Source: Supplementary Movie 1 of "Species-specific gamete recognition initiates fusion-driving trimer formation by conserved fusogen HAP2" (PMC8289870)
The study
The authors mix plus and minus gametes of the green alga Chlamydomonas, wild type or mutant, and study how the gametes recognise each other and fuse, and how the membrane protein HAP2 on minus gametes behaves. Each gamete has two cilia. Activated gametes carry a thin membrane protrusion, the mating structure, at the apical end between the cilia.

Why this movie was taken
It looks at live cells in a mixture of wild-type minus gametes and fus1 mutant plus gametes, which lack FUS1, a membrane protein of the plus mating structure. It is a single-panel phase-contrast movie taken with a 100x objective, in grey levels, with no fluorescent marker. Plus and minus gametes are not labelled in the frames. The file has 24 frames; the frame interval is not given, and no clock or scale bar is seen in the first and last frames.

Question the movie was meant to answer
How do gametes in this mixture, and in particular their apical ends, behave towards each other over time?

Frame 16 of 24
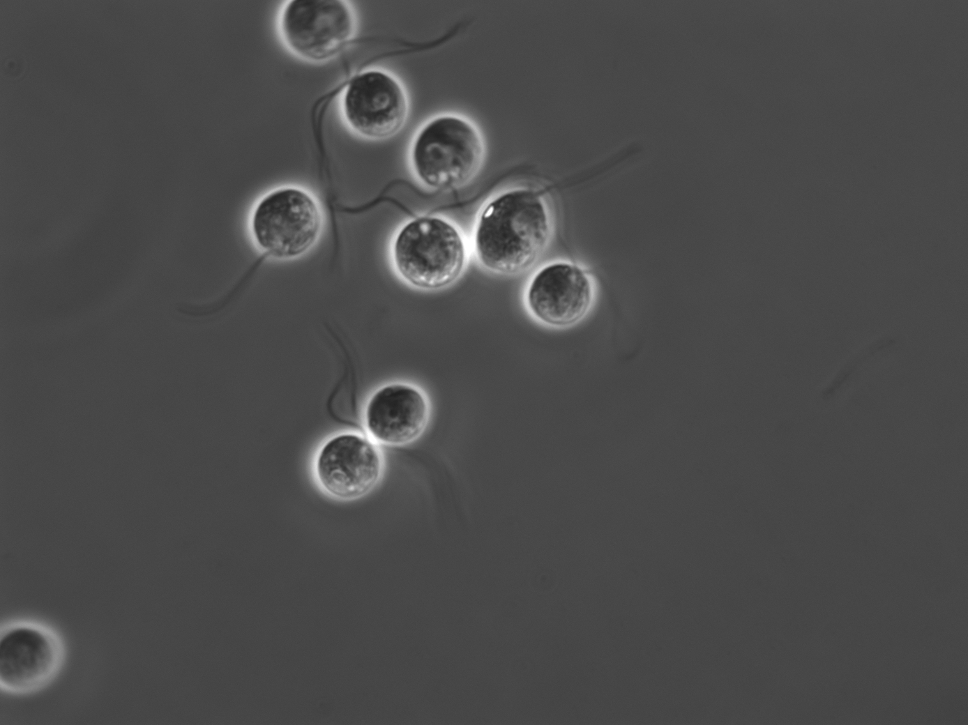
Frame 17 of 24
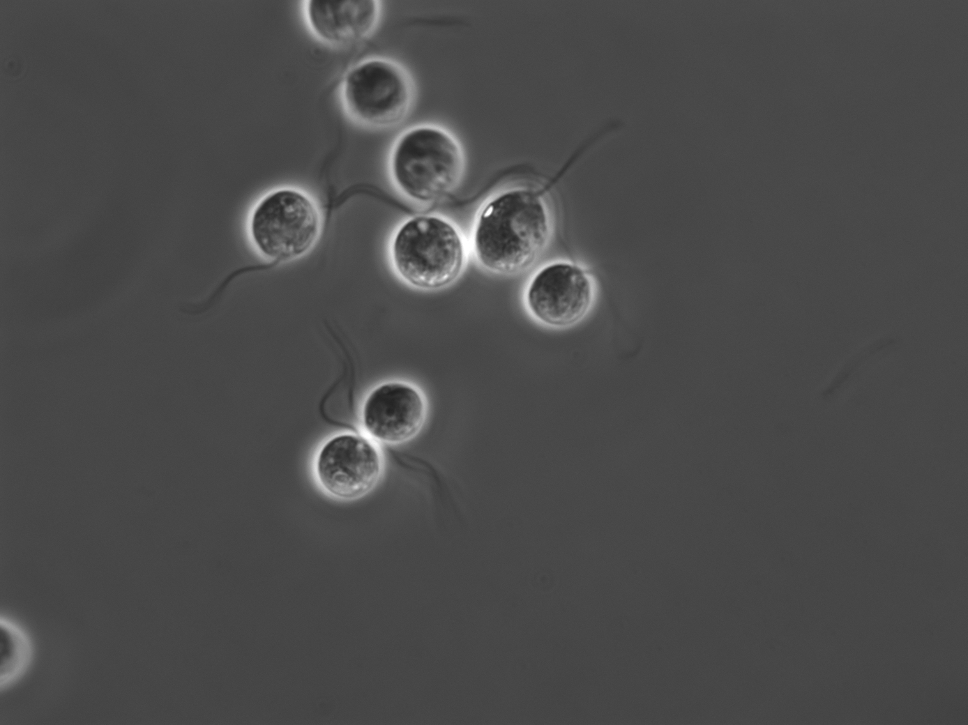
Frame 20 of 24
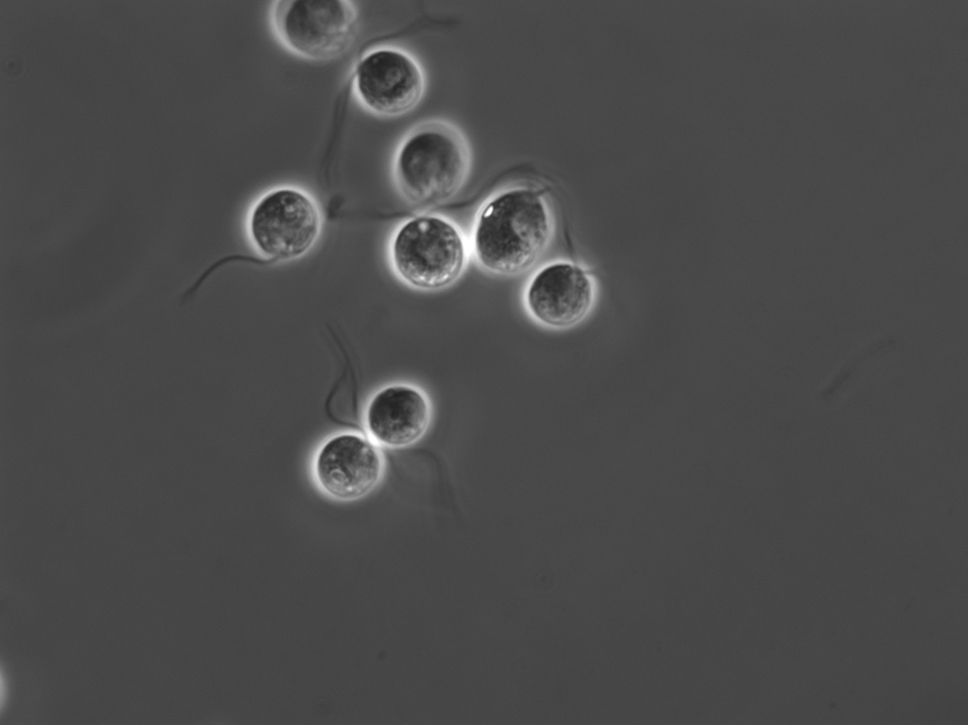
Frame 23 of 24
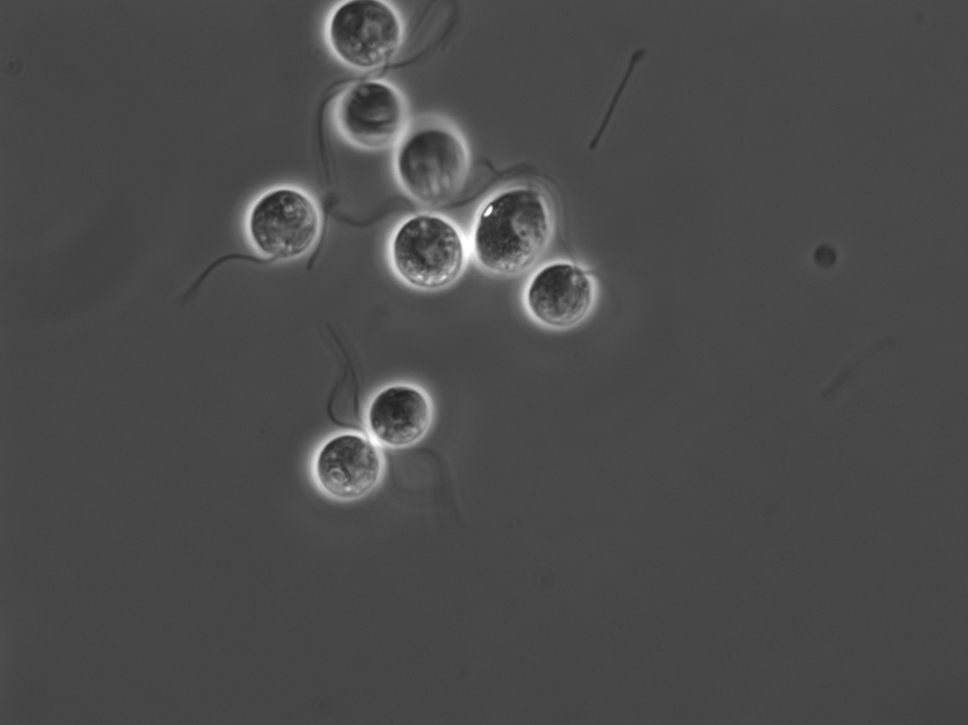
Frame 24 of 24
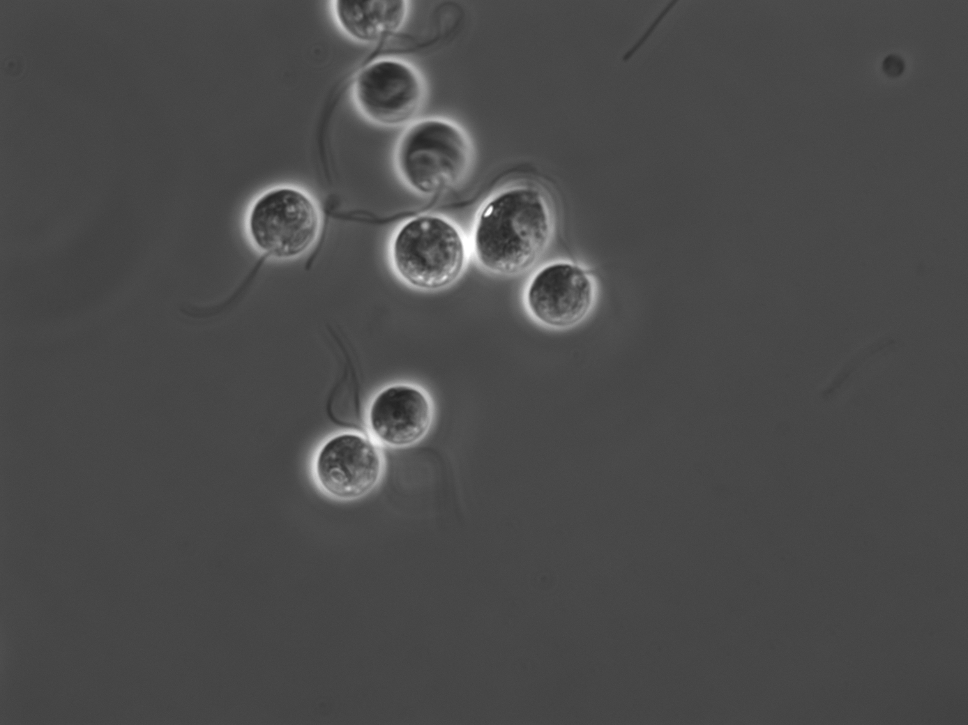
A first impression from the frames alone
One cilium appears to be shed from a cell held by ciliary adhesion, after folding, with a sharp basal bend just before. The frames show the outward cilium folded toward the lowest gamete in frames 18-20. In frame 21 it is faint and raised, with a dark, sharply bent base. In frame 22 a straight free rod of similar length lies just off the apex, and it drifts away in frames 23-24 with no outward base visible on the cell. From established knowledge, acid or calcium shock usually makes Chlamydomonas drop both cilia. Here neighbouring cells keep theirs, and a faint strand from this cell toward the lowest gamete remains, so the loss looks local and perhaps limited to one cilium. Inference: pulling or bending at the base during adhesion, or during release from a partner, might trigger local severing. Spontaneous loss or damage on the slide is also possible. A passing free cilium seems less likely, because the rod appears beside the apex just as the attached cilium disappears.

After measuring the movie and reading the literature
A mating alga drops one cilium on camera
In one of nine green algal cells in a mating mixture, a cilium folds back, swings up with a sharp bend at its base and about two seconds later is a loose straight rod drifting away; why it came off cannot be told.

What cannot be tested comes first. There is one event, cells are unlabelled, frames are about 2 s apart, and no wild-type or unmixed movie of this kind is available. So neither the cause nor any link to fus1 or to adhesion can be tested.

Chlamydomonas gametes hold each other by their cilia before their mating structures meet. Here the plus gametes lack FUS1, and ciliary motility keeps pushing apical ends together without attachment. The first reader thought one cell shed a cilium.

The pixels bear this out for 1 of 9 cells. The large gamete's outward cilium moves with a free tip through frames 1-17, lies folded toward the lowest gamete in 18-20 and stands up with a sharp basal bend in 21. In 22 a straight rod lies just off the cell, and it leaves in 23-24. The root is the decisive mark: its notch in the halo is there in 21 of 21 frames, fold included, and in 0 of 3 after. The cell neither moves nor changes focus appreciably. The rod is about 110 px, the attached cilium 95-107 px in projection. No rod lies there or on its back-extrapolated path one frame earlier. A stray rod is unlikely but not excluded, since others exist on the slide.

Fig. 3c gives the clock: its panels at 0, 2, 4 and 6 s match frames 1-4 by eye. Release took about 2 s at most.

Several measurements weaken a story of local severing by adhesion. The cilium was not visibly held before folding and pointed away in frame 21. The rod follows the direction of a round particle in one interval but not in the other. Only three other cells, the left gamete and the lower pair, clearly keep cilia to the end. The nearest neighbour's looped cilium disappears from view at frame 20 while its body focus is steady, so a wider stress cannot be ruled out. A strand at the large gamete's apex remains but may be a partner's, so single loss is not shown.

The source paper, in what was read, does not mention the event, and Fig. 3c crops this cell out. The nearest paper opened, PMC9695637, already has loss of only one flagellum by shear, and PMC7358129 lists shear among shedding stimuli. Only the setting is left as new, after a limited search.

Verdict: a real detachment, an ordinary kind of ciliary loss, cause unknown. Faster films of fus1, wild-type and unmixed gametes, counting such losses, would settle it.

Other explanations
1. Passing loose cilium while the attached one hides. For: loose rods on this slide. Against: base notch gone though visible even in the fold; fold streak absent; no rod on the path in frame 21. Entry from out of focus within 2 s is not excluded. 0.06.
2. Adhesion-driven severing by pull or bending against the lowest gamete. For: folded against it for three frames; that gamete's loop disappears at frame 20 (contrast 6.1 to 2.9). Against: no taut link; free tip in 1-17; in 21 it points away. The needed tests (labelled cells, force, unmixed control) cannot be run. 0.15.
3. Flow tears it off. For: from frame 23 to 24 rod and a round particle move alike (-69 and -70 degrees). Against: from 22 to 23 they differ (-66 and -49 degrees; 49 and 328 px), and no cell is displaced. 0.08 as sole cause.
4. Slide-wide stress making several cells drop cilia. For: earlier loose rods, and the lowest gamete's loop disappears two frames before while its body focus is steady (27.3 to 25.0). Against: 3 cells clearly keep cilia; no second rod is seen. 0.07 as a synchronous shock; milder slide stress is part of the main explanation.
5. Splice or drift. Against: steady frame differences and registration. Below 0.02.
Items 2-4 are causes, given that detachment is real.

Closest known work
Nearest: PMC9695637 (opened, passages). Stirring shear removes only one of two Chlamydomonas flagella; later some stopped cells' flagella 'were rounded and detached', ascribed to iron. Same: loss of a single flagellum by a mechanical cause, and late detachment. Different: stir bar, no gametes. Left as new: only the setting, one loss filmed in a non-fusing mating clump.
PMC7358129 (opened, passages): Chlamydomonas sheds flagella on chemical, temperature and mechanical shear stimuli; a calcium-sensitive break point at the base is discussed. Different: no mating mixtures in the passages read.
PMC5068960 (opened, passages): deflagellation mutants, ADF1; nothing on single loss in what was read.
PMC8777248 (opened, passages): gamete adhesion review; mentions ectosomes shed from cilia, not shed cilia, in what was read.
PMC6699714 and PMC12110593 (abstracts only): live whole-cilium shedding in mammalian cells; shear-driven loss in Xenopus.

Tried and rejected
Largest-notch search jumped to the neighbouring strand in 22-24, so a tracked base notch was used. Left-gamete cilium boxes failed as a control: flat in a check, and in a check high only when the cilium happened to cross (12.2 in frame 17, 1.1-1.6 in most frames although the cilium is visible); the image was used instead. Common flow direction as proof of drift was weakened: it holds for one of two intervals. My first claim that neighbours keep their cilia was narrowed to 3 of 9 cells. A second shedding by the lowest gamete at frame 20 is undecided: loop gone, no rod seen, loop faint before.

